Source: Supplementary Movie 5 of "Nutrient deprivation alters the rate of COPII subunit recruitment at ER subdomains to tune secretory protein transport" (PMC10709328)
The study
The authors tag native components of the COPII coat, which packages newly made secretory proteins at the endoplasmic reticulum (ER), in human RPE1 cells (immortalized retinal pigment epithelial cells). They use live imaging to study the coat and cargo export under different nutrient conditions.

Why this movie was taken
It is the nutrient-replete control for a cargo release assay; companion movies show cells deprived of nutrients. The cell is a control RPE1 cell expressing ss-DsRed, a model secretory cargo. It is DsRed with an ER export signal, fused to a mutant FKBP that makes it aggregate inside the ER. Adding the small molecule SLF dissolves the aggregates so the cargo becomes free to leave. Single panel, live spinning-disk confocal; the grey signal is ss-DsRed fluorescence. No other marker is shown. The printed clock runs from 3 to 30 min in the usable frames, probably counted from SLF addition (not stated) and probably in 3 min steps. Scale bar 10 µm.

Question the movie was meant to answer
How are the distribution and brightness of the cargo in the cell affected over time by its release, when nutrients are available?

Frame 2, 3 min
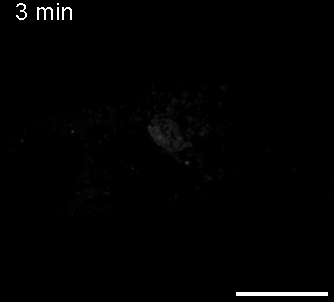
The secretory pathway begins at the ER, where newly made proteins are gathered at exit sites. There the COPII coat assembles: Sar1 recruits Sec23/Sec24, Sec24 binds export signals on cargo, and Sec13/Sec31 helps shape the carriers. Cargo then passes through the intermediate compartment to the Golgi, and from there to the cell surface. Here ss-DsRed has been held in the ER lumen because its mutant FKBP domains stick to one another. SLF occupies those domains and breaks up the aggregates, so a pool of cargo becomes exportable almost at once. This well-fed cell tests how quickly its export machinery clears that pool, as the baseline for starved cells.

By 3 min the first cargo has left the ER and reached a probable Golgi ribbon. At 0 min ss-DsRed lay in a faint ER-like sheet that outlined the nucleus, and no Golgi-like body was visible. Now that sheet has faded but can still be made out, while a compact, folded, net-like body about 5 µm long has appeared at the nuclear edge. Its absence at 0 min argues against leakage before SLF, although no marker confirms that it is the Golgi. Dim puncta around the body were already there at 0 min, as was a brighter one beyond one end, so many of them are probably residual aggregates, exit sites or endosomes instead of newly formed carriers.

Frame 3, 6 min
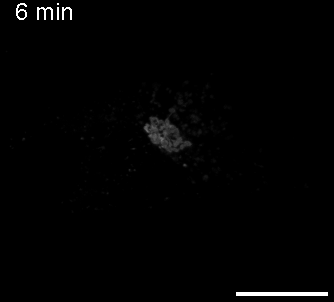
The ER is emptying into the presumed Golgi, which gains cargo faster than it loses it. Over these three minutes ss-DsRed more than doubles in the compact body, while the ER-like sheet beside and around the nucleus fades almost to nothing and breaks into scattered puncta. Loss from one compartment with gain in the other is what ER-to-Golgi transport should produce. The visible total also rises, probably because cargo too dilute to show in the ER becomes visible once concentrated. The timing fits another release assay, in which cargo reached the Golgi within 10 min (PMC6605799).

The body keeps its place and overall size but now shows lobes and closed loops, as expected if cargo is filling the lumen of connected cisternae; some real remodelling of the membranes is also possible. From one edge, a thin tubule about 1.5 µm long ends in a rounded swelling. It could be a carrier merging with the Golgi or membrane being drawn out, and one frame cannot give its direction.

Many outlying puncta have changed position and a few look elongated, which suits moving carriers better than fixed aggregates, though three-minute gaps prevent tracking them.

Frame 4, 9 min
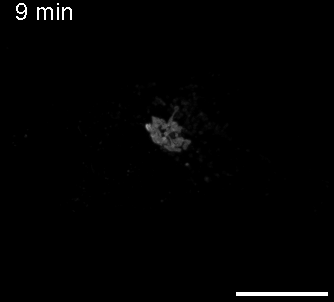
Cargo is still accumulating in the presumed Golgi, but by a smaller step than between 3 and 6 min. ss-DsRed now fills the body more evenly: many of the closed loops seen earlier have given way to broader, sheet-like lobes, as expected if cargo is spreading through connected cisternae. The ribbon also seems to be remodelling, because an opening crossed by thin strands has appeared inside it. One lobe at its edge has become much brighter, perhaps through local delivery, concentration of cargo, or stacks turning edge-on.

The tubule has persisted, with a broader base and a swelling that now looks ring-like. Lasting three minutes, it looks more like an extension of Golgi membrane than a carrier caught in brief fusion, though it could have re-formed between frames.

Outlying puncta are fewer and fainter on one side of the Golgi, which fits peripheral cargo moving inward; a focus shift could contribute. A few brighter spots nearly hold their positions, so not all are fast-moving carriers.

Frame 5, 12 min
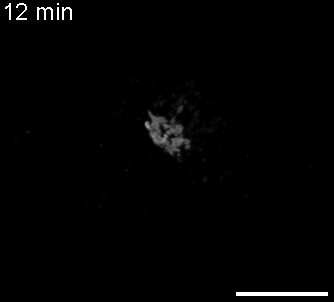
Cargo is still arriving at the presumed Golgi faster than it leaves: its total ss-DsRed rises by about a quarter from 9 to 12 min, at least as large a step as the one before. The gain comes both from brighter lobes and from a somewhat larger labelled area. No continuous ER sheet remains visible, so the ribbon is probably being supplied by ER cargo too dilute to see or by carriers already on their way; a small focus change could add to the rise.

The ribbon itself keeps remodelling. Its lobes are rounder and separated by wider gaps, the strands crossing the earlier opening are gone, and a pointed extension has grown from one corner, probably membrane pulled along microtubules by motors. The bright edge lobe persists, so it is a lasting local concentration or stack orientation.

The tubule now has swellings at its tip and base joined by a much thinner neck, and its base looks barely attached. This suggests thinning before fission into a carrier, but no separation is seen. One bright punctum near the Golgi has disappeared, by fusion, movement or loss of focus, while fainter ones farther out stay almost in place.

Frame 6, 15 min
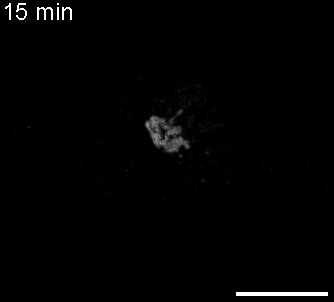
Arrival and exit of cargo now look roughly balanced: after the rise up to 12 min, ss-DsRed in the presumed Golgi stops increasing and slips by only about 6% by 15 min, a change that focus alone could cause. With peripheral puncta also at a low, most visible cargo is now inside the ribbon, so the cell is between ER export and onward release.

The ribbon has drawn in its margins. The pointed extensions at both ends are gone, leaving rounded contours, so they were short-lived, either retracted or detached. The bright edge lobe has dimmed slightly and now joins its neighbours, as expected if its cargo spread into them or the stack turned.

The tubule's neck has thickened again, which weakens my earlier suggestion that it was about to undergo fission. A rounded punctum now sits just beyond the end where one point was lost. It could be a departing post-Golgi carrier, but an incoming carrier would look the same. Most peripheral puncta remain faint, with no clear wave of export.

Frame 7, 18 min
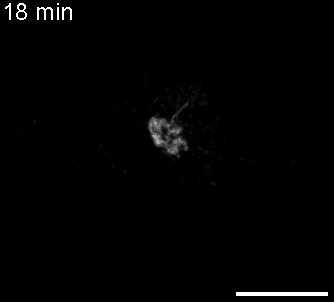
Arrival and exit of cargo still look roughly balanced, but the presumed Golgi is now extending membrane outward. The tubule has lengthened from about 1.8 to 2.8 µm, becoming thinner and straighter and losing most of its terminal swelling, as if the same membrane and cargo were stretched by a motor, probably a kinesin on a microtubule. This growth away from the ribbon supports a Golgi extension over an arriving carrier. Such tubules can become post-Golgi carriers, but its base still reaches the ribbon and no fission is visible.

Within the ribbon, ss-DsRed has become more uneven: patches along the side away from the tubule have brightened while parts of the lower lobe have dimmed and opened into gaps. Cargo may be concentrating in subdomains as the cisternae rearrange, though a focus shift could contribute.

A punctum resembling the one beyond the ribbon's end now nearly touches it, making departure less likely if it is the same structure. Peripheral puncta remain faint, without an obvious export wave.

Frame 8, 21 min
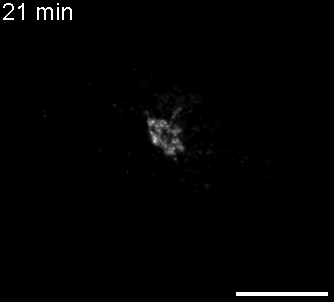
The presumed Golgi still holds its cargo load: total ss-DsRed in it stays within about 3% of its 18 min level, so no net loss can be claimed. Within the ribbon, cargo is distributed slightly more sharply into strands and spots, and a few subdomains along the edge have brightened while one lobe has dimmed. Cargo may be gathering at budding sites, although a focus change could contribute.

The first hint of onward export lies outside the ribbon, where small puncta become modestly more numerous and brighter, near it and farther out, after their low at 15 to 18 min. They could be outgoing carriers or late ER-derived cargo.

The long tubule did not keep growing. Its bright part is now about 1.7 µm long and thicker, as expected if membrane under tension recoiled after a motor let go. Only a faint link reaches the ribbon, so fission is possible, but the piece has not moved away. The ribbon has meanwhile sent out a new thin extension from another corner, tipped by a spot, so tubulation is repeated and short-lived. The punctum at the opposite end is again separated from the ribbon, which weakens the case for its fusion.

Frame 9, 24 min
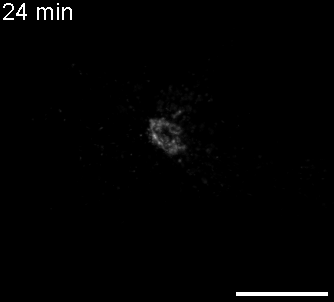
Exit now outpaces arrival. Total ss-DsRed in the presumed Golgi falls by about 30% in three minutes, the first clear loss. Puncta farther out rise slightly, on several sides, but they hold only a small part of what the ribbon lost. Cargo may have left in carriers too dim or fast to show, or already been secreted, and a focus change or bleaching could add to the drop. Onward transport is therefore likely, but this step alone does not prove it.

As the ribbon empties, its cargo lies mostly along a rim around a wide central gap, and one lobe has become a closed loop. Its long side keeps the brightest spots, so cargo leaves unevenly or that side is still being supplied.

The former tubule is now a short rod about 1 µm long with a bright tip and no clear link to the ribbon, which strengthens the case for fission, yet it has barely moved, so it may be detached but not yet transported. The thin corner extension has gone, by retraction or release. The punctum at the opposite end sits farther out, which favours departure if it is the same one.

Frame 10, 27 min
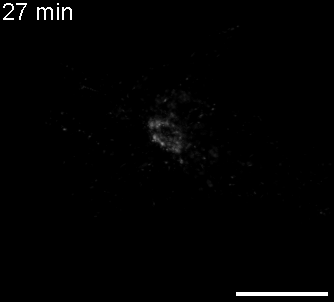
Exit continues to outpace arrival, and cargo is now seen in probable post-Golgi carriers far from the presumed Golgi. ss-DsRed falls by another quarter in the ribbon, while puncta become more numerous and brighter in the periphery. Some are elongated, and thin streaks up to about 2 µm long lie roughly 10–14 µm from the ribbon. Such shapes suit tubular carriers, or small ones blurred by movement during exposure, probably driven along microtubules by kinesin; in HeLa cells, loss of the kinesin KIF5B slows post-Golgi carriers (PMC6605799). Neither bleaching nor a focus shift easily explains new distant streaks, so this strengthens the case for onward transport, although no fusion with the plasma membrane is visible.

The rim has opened on its brighter side, leaving two cargo-rich arcs, and the closed loop has faded into scattered spots. The ribbon may have separated there, or that stretch may simply have emptied.

The outer part of the short rod is gone, but a small dim spot remains next to the ribbon where its inner end lay. The rod may have shortened back toward the ribbon, or shed its tip as a carrier; the frames cannot separate these. The punctum at the opposite end has barely moved, so it is not a fast-departing carrier.

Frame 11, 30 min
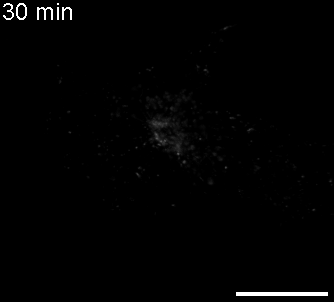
The Golgi keeps emptying at a similar pace, losing about 30% of its remaining ss-DsRed in this interval and ending near one third of its 12 min peak. The presumed ribbon is now a faint, grainy haze, with cargo strongest in a diffuse patch along one margin and a short row of spots on the opposite arc. Those spots are probably budding domains or the last cargo-rich cisternae. The ribbon may have left focus slightly, but sharp spots beside it argue against focus loss as the whole cause.

Cargo meanwhile travels in probable post-Golgi carriers, small spots and short rod-like profiles that have again become more numerous and brighter, on several sides and out to about 18 µm. One streak lies near a similar streak from 27 min, at the end of a line of puncta, which suggests a shared microtubule route. Fainter, rounder bodies around the ribbon resemble those present before it filled, so they are more likely endosomes or other long-lived structures than departing cargo.

In this well-fed cell, then, released cargo filled the Golgi over about 12 min, stayed near a plateau until 21 min, and had lost about two-thirds of its Golgi signal by 30 min. Secretion itself is inferred, since no fusion at the cell surface is visible.

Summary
Secretory cargo leaves the ER in COPII-dependent carriers, passes through the Golgi and travels on toward the cell surface. Here SLF should dissolve the ss-DsRed aggregates, releasing a synchronized pool. At 0 min cargo lay in a faint ER-like sheet outlining the nucleus, with no Golgi-like body. By 3 min a compact, net-like body, probably the Golgi ribbon, had appeared at the nuclear edge, and by 6–9 min the ER sheet had faded from view. Arrival exceeded exit until about 12 min, when the ribbon reached its peak. From 12 to 21 min its total signal stayed within about 6% of that peak, suggesting that arrival and exit were roughly balanced, while cargo became patchy and a tubule lengthened to about 2.8 µm. Exit dominated from 21 min on: the ribbon lost 25–30% of its signal in each three-minute step and fell to about one third of its peak. Peripheral puncta began to rise at 21 min and clearly increased at 27–30 min, when probable post-Golgi carriers, some elongated, lay up to about 18 µm away. COPII itself and fusion with the plasma membrane were not seen.

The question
Largely answered for this one cell. With nutrients available, released cargo moves from the ER to the presumed Golgi within 3 min, builds up there until about 12 min, stays through 21 min, then dims there and appears in dispersed, sometimes elongated carriers. The contrast between 0, 3, 12, 21 and 30 min shows this rise and fall clearly. The movie does not show how much cargo was secreted: the carriers hold only part of what the Golgi lost, there is no Golgi or surface marker, dilute ER cargo is below the display, and bleaching or focus drift may add to the late dimming. In the companion movies, a cell starved for 2 h still gains Golgi cargo at 30 min, while one starved for 24 h peaks near 18 min and then declines. Retention in the first makes bleaching a less likely main cause of the loss here, if imaging was comparable, but one cell per condition cannot establish a typical rate or the effect of nutrients.

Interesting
First, a tubule at the same site on the ribbon persisted from 6 to 18 min, lengthened, shortened by 21 min and was an apparently detached rod at 24 min; at 27 min only a spot remained at its inner end. It may be a long-lived export tubule that eventually undergoes fission, or one that retracts. Confidence is moderate for persistence and low for fission. Imaging every second with TGN and microtubule markers, with kinesin or PKD inhibition, would test this.

Second, the ribbon emptied unevenly: its long edge kept bright spots at 24 and 30 min. These could be export domains, late-filled cisternae or stacks seen edge-on. Confidence is moderate for the pattern and low for the cause. Volumetric imaging with cis- and trans-Golgi markers would separate these.

Third, a round punctum lay beyond one end of the future ribbon at 0 min, before any Golgi filling, and stayed nearly in place until 9 min; it was lost at 12 min, and a similar one sat near that site from 15 to 30 min. The early one could be a residual aggregate, an endosome or a lysosome, and the later one the same object or a carrier. Confidence that it is one object is low. Fast tracking, FRAP and LAMP1 or exit-site markers would help.

